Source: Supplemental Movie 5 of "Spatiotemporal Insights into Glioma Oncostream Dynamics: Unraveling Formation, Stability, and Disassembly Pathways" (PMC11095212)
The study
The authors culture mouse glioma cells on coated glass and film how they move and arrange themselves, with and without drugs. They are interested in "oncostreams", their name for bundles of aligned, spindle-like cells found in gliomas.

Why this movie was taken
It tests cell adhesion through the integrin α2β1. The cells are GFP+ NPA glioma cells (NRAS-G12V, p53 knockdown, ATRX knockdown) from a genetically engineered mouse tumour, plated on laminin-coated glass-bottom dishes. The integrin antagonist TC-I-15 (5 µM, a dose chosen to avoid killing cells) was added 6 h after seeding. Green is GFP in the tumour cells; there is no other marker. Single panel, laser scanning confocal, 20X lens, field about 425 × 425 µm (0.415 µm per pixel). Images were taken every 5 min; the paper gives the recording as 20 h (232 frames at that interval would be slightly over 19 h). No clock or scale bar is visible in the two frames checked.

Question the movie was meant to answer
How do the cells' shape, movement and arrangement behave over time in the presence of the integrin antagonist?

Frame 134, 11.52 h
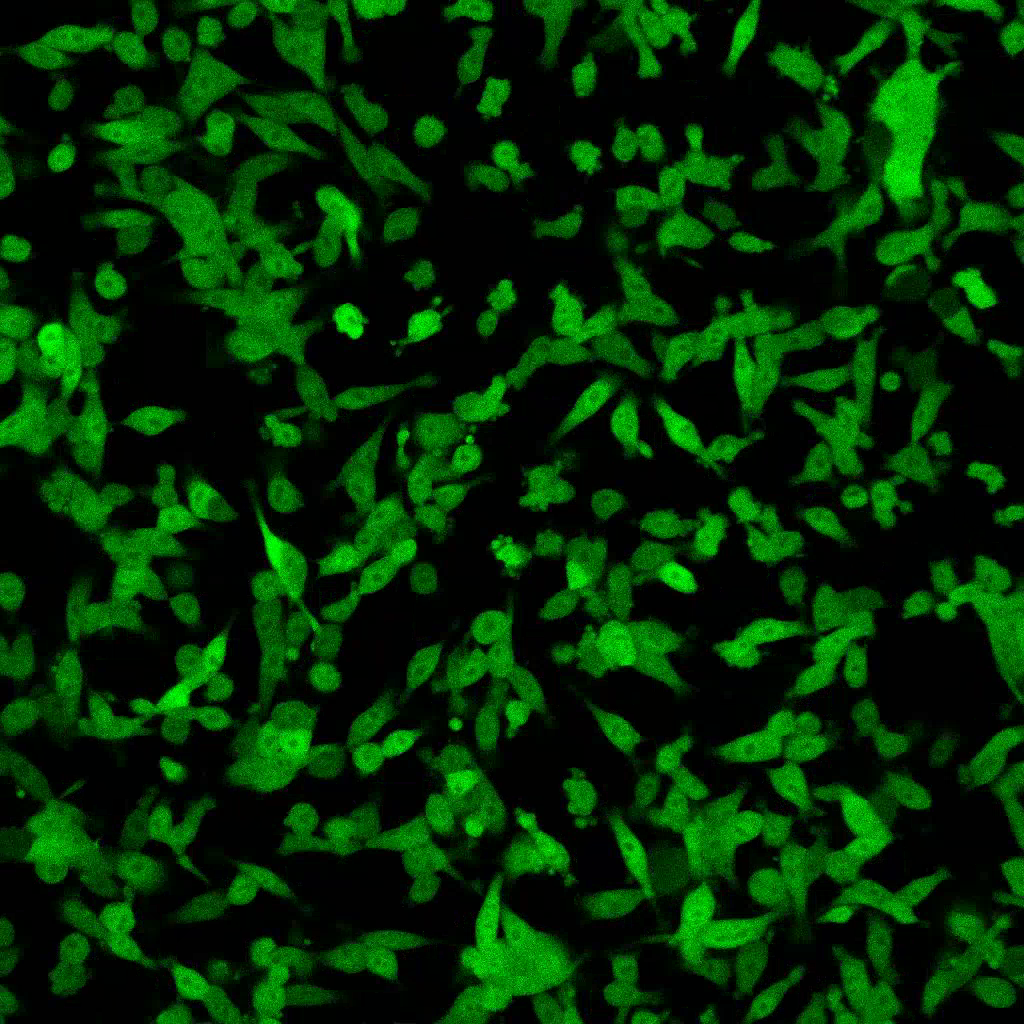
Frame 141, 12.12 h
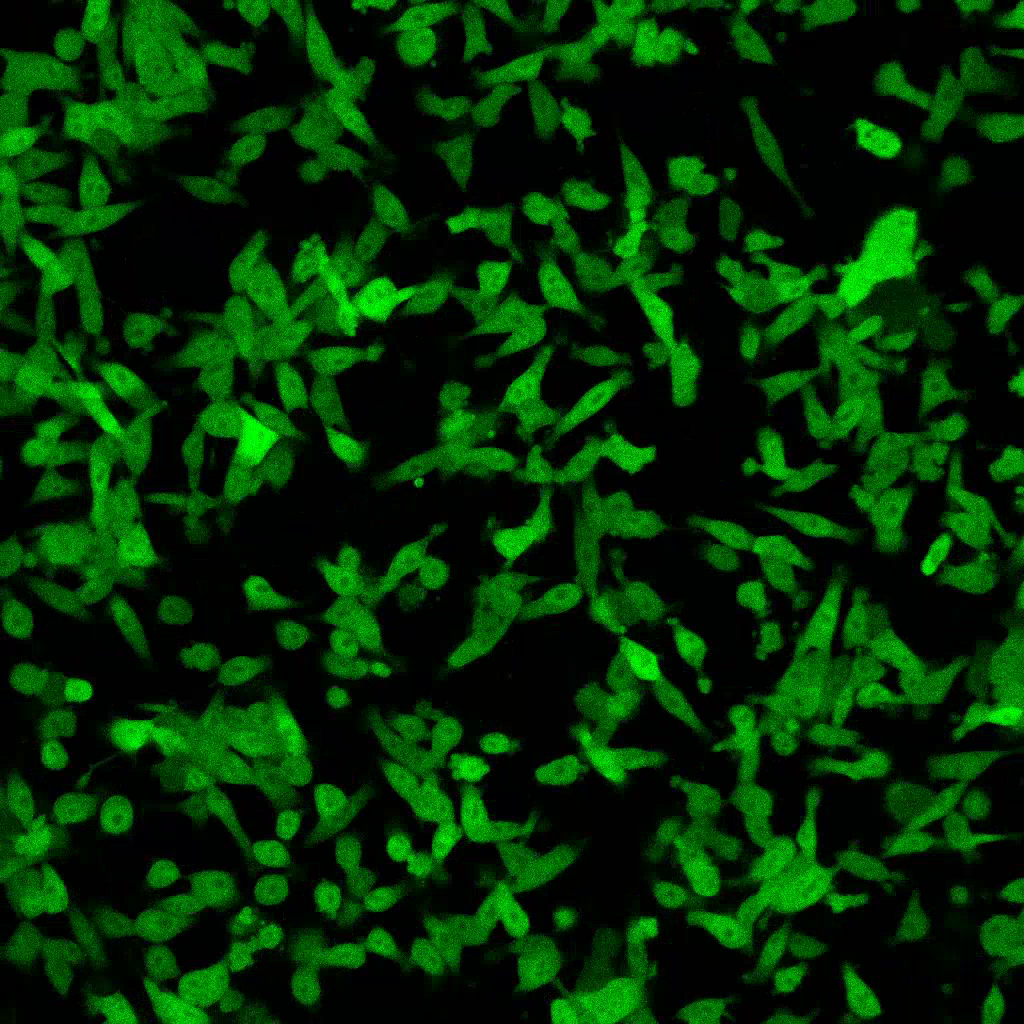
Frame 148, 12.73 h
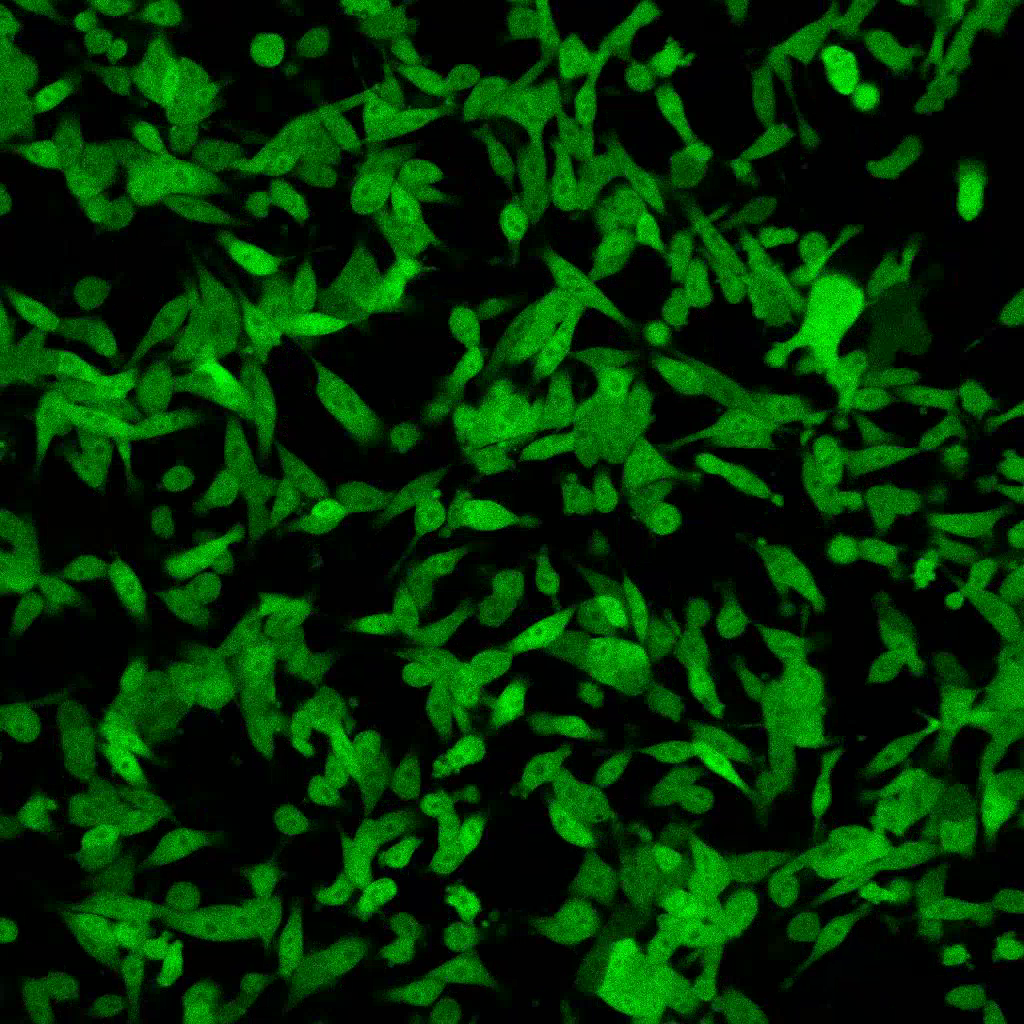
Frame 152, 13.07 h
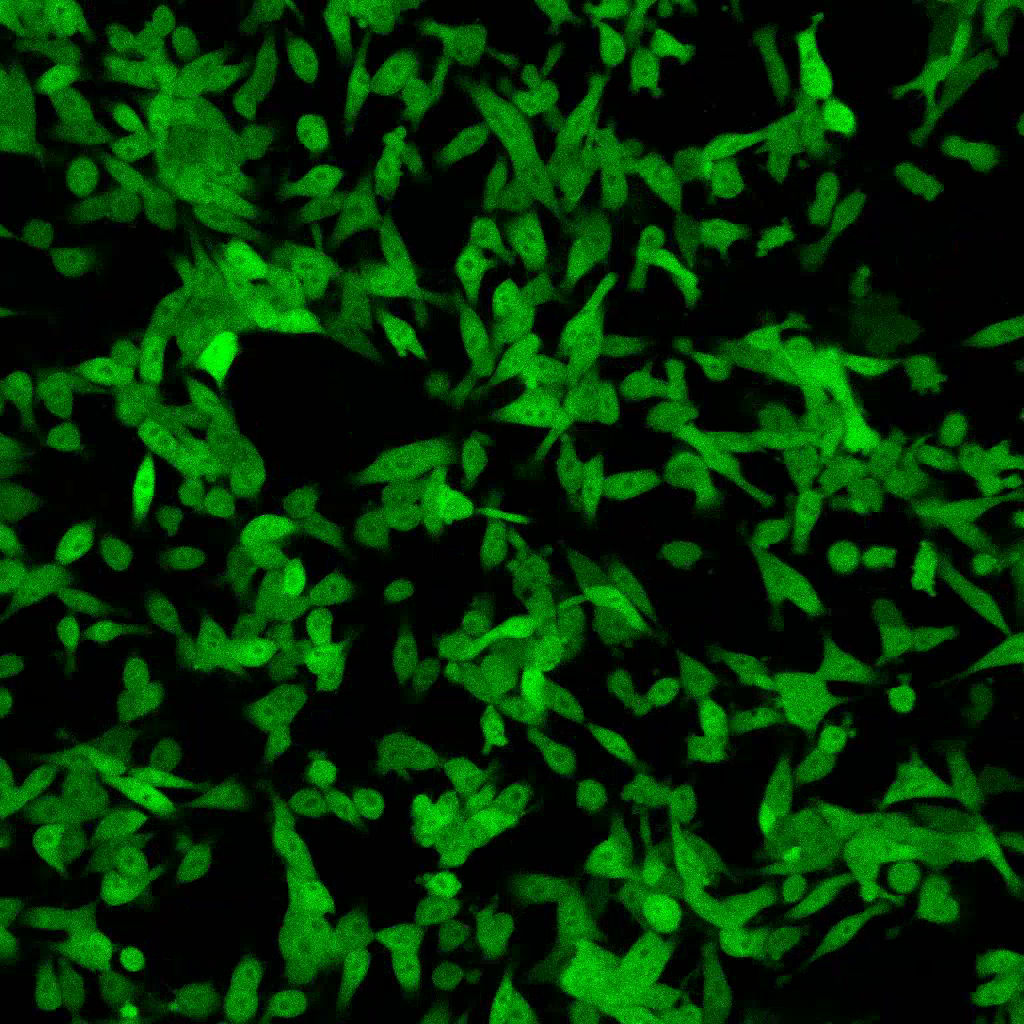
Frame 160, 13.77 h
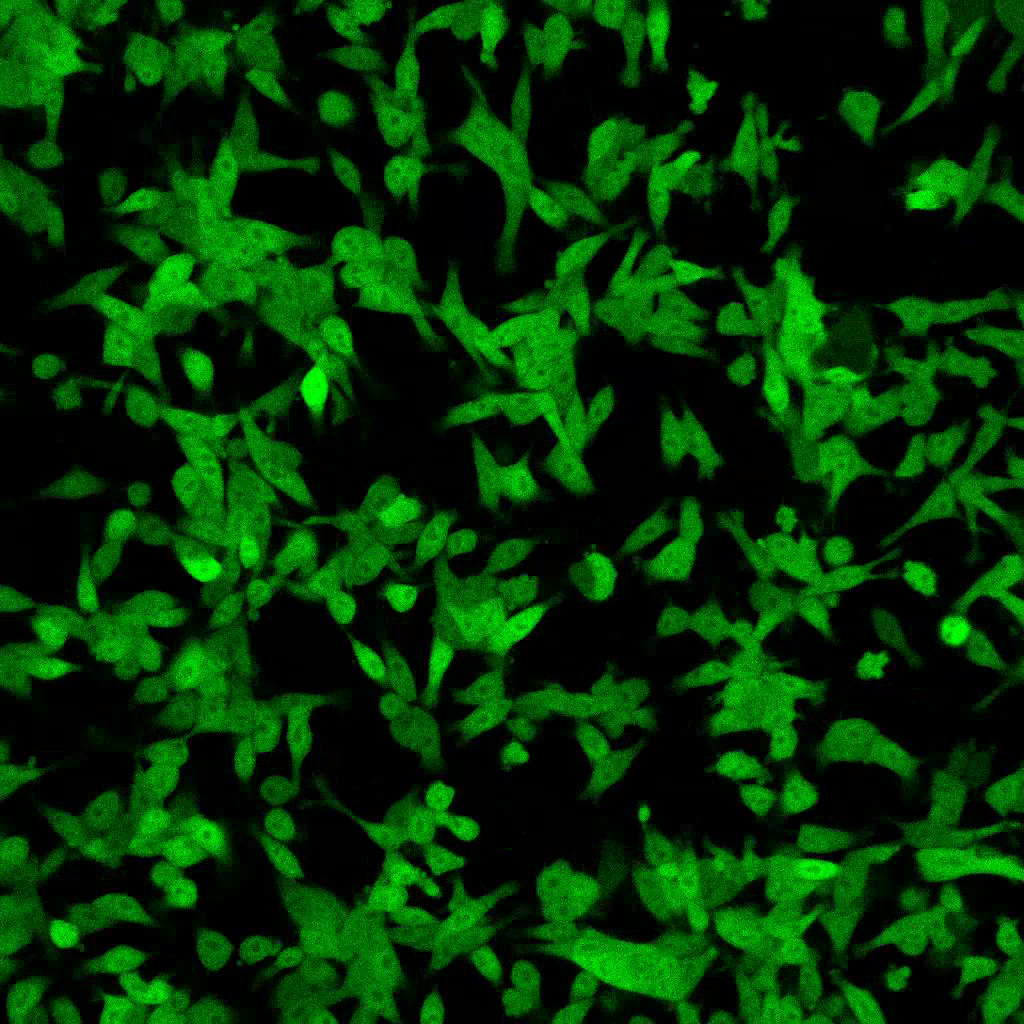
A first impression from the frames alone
Near-synchronous flips of the population between short ovals and broad or tapered cells. Frames: long spindles give way to short cells near 10.6 h. Short cells broaden at 12.29-12.47 h, many shorten again by 12.90-13.07 h, then broaden by 13.33 h. Many separate cells change within two or three frames, faster than independent adhesion cycles should coincide. Inference: either a shared contractile pulse (diffusible signal, calcium or Rho wave, mechanical or thermal disturbance) or a rocking focal plane, which would cut thin lamellae at low z and only cell bodies at high z. The focus reading is at least as likely. It would also weaken the notes' claim that blebbed and spread states interconvert quickly. If real, population-wide contraction waves would be the unexpected result.

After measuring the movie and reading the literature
Tumour cells change shape, but not in unison
In a film of mouse brain tumour cells given an adhesion-blocking drug, cells keep rounding and stretching on their own schedules; cell-covered area in the lower left and centre rose, fell and rose by about 3% of the area there at the flagged times, but the rest of the field did not follow.

The tests that would settle the cause, a z-stack, a contractility reporter and a matched untreated field, cannot be run here. What can be tested is whether glioma cells in this film flip together between short ovals and broad or tapered shapes, as the first reader thought, at frames 143-145, 150-152 and 155.

Field-wide they do not. At the claimed broadening, shortening and rebroadening, 12, 9 and 9 of 16 tiles rise in covered area, where a common flip would need nearly all up, then down, then up. Tiles fluctuate independently over the window (r = 0.000), and the fraction of round cells varies no more than counting noise. Round, blebbed and tapered cells sit side by side in every frame viewed. A synthetic one-pixel common widening would have been seen.

One measurement supports the reader. In the lower left and centre, cover rises from 0.452 to 0.480, falls to 0.446 and rises to 0.468 at just those frames, a sequence met at 0.5% of times there. Since place and time were picked from the same film, and mirror regions reach similar scores at other times, chance remains plausible. The rest of the field does not follow (r = -0.08), and the tiles inside the region are not correlated with each other (r = -0.016). Regional cover follows the amount of GFP in the plane (r = 0.95), as cells entering and leaving would give, though flattening or focus could contribute. Few cells could be linked across these steps: 11 of 18 grew at the first, 2 of 2 shrank over 145-150, 12 of 14 grew over 150-152, against the shortening.

Focus rocking is not shown either: edge and interior sharpness do not track cover at zero lag, although faint rims do and texture correlates weakly at a two-frame lag. A slow rise in cover from frame 134 to 147, in 13 of 16 tiles, also remains.

The only abrupt field-wide change in the film is elsewhere. At frame 96 all 16 tiles broaden, one frame after the field jumps by about 229 um, and the change mostly reverses by frame 99. Its cause is undecided. Four other movies show no such step.

Single-cell rounding and respreading is seen; its link to weak adhesion is inference, helped by known detachment-driven rounding (PMC10165398) and rounding of glioma cells (PMC3228695). The paper passages, Figure 6 and supplement passages read give no shape time course. I would treat the finding as a modest regional fluctuation read as a population event, and check any Movie 5 tracks that cross frame 95.

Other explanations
1. Rocking or tilting focus in f123-155 (about 8%). For: faint-rim area follows cover (whole-field r=0.8; 0.57 regional), partly built in since rim overlaps cover; interior texture correlates up to 0.42 when cover leads or lags by two frames. In-plane GFP moving with cover could also be a focus effect. Against: edge and texture at zero lag do not track cover (-0.07 and 0.22 whole field; -0.13 and -0.25 regional), and decline smoothly. Not measurable without a z-stack.
2. Local shared contraction in the lower left and centre (about 5%). For: regional sequence, a check. Against: within-region tile r=-0.016 and no positive correlation between adjacent 53-um tiles (-0.04; same sign as other windows), checks.
3. Field-wide contractile pulse (about 1%). Against: checks.
4. Slow hour-long shared modulation, f134-147 (about 4%). 13/16 tiles up once; no repeat, movie trends up anyway.
5. Stage shift in the window: excluded. The only jump is f94->95, about 229 um.
SEPARATE, outside the reader's window: right after that jump, f96 broadens in 16/16 tiles and mostly reverses by f99. Refocus/handling or a brief real spreading response both fit; undecided.

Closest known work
PMC10165398 (opened, passages), nearest: partial loss of substrate adhesion drives actomyosin- and ERM-dependent rounding of interphase cells (HeLa, detachment with Accutase). Same: likely basis for single-cell rounding. Differs: no glioma, no TC-I-15, imposed detachment, not spontaneous cycling.
PMC3228695 (opened, passages): SOX2-depleted glioma cells bleb, round and move amoeboid-like with RhoA/ROCK2. Same: glioma rounding with reduced adhesion. Differs: genetic cause; nothing on synchrony in passages read.
PMC4328143 (opened, passages): stochastic, reversible switch to bleb motility in zebrafish progenitors. Same: independent reversible switching. Differs: cell type and setting.
Searches for shared contraction pulses and glioma pacemakers gave no direct match. Left as new: nothing established.

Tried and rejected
Failed runs redone: checks. Tested without support for a population flip: sharpness oscillation (1, 17), stage jitter (8), over-dispersed roundness (17), tile synchrony at lags 0, 2, 4 (10), linked-cell common changes (27, 36), neighbour-tile correlation (36). The whole-field test alone missed the reader's regional sequence; the region test (36, 38) found it and changed the verdict from not confirmed to partly confirmed. Power-spectrum ratio did not separate f95 from f96 (0.071, 0.070). Could not run: z-position, calcium/Rho readout, matched untreated movie. Not done: manual cell tracking; front mapping was limited to looking at tile maps (17).

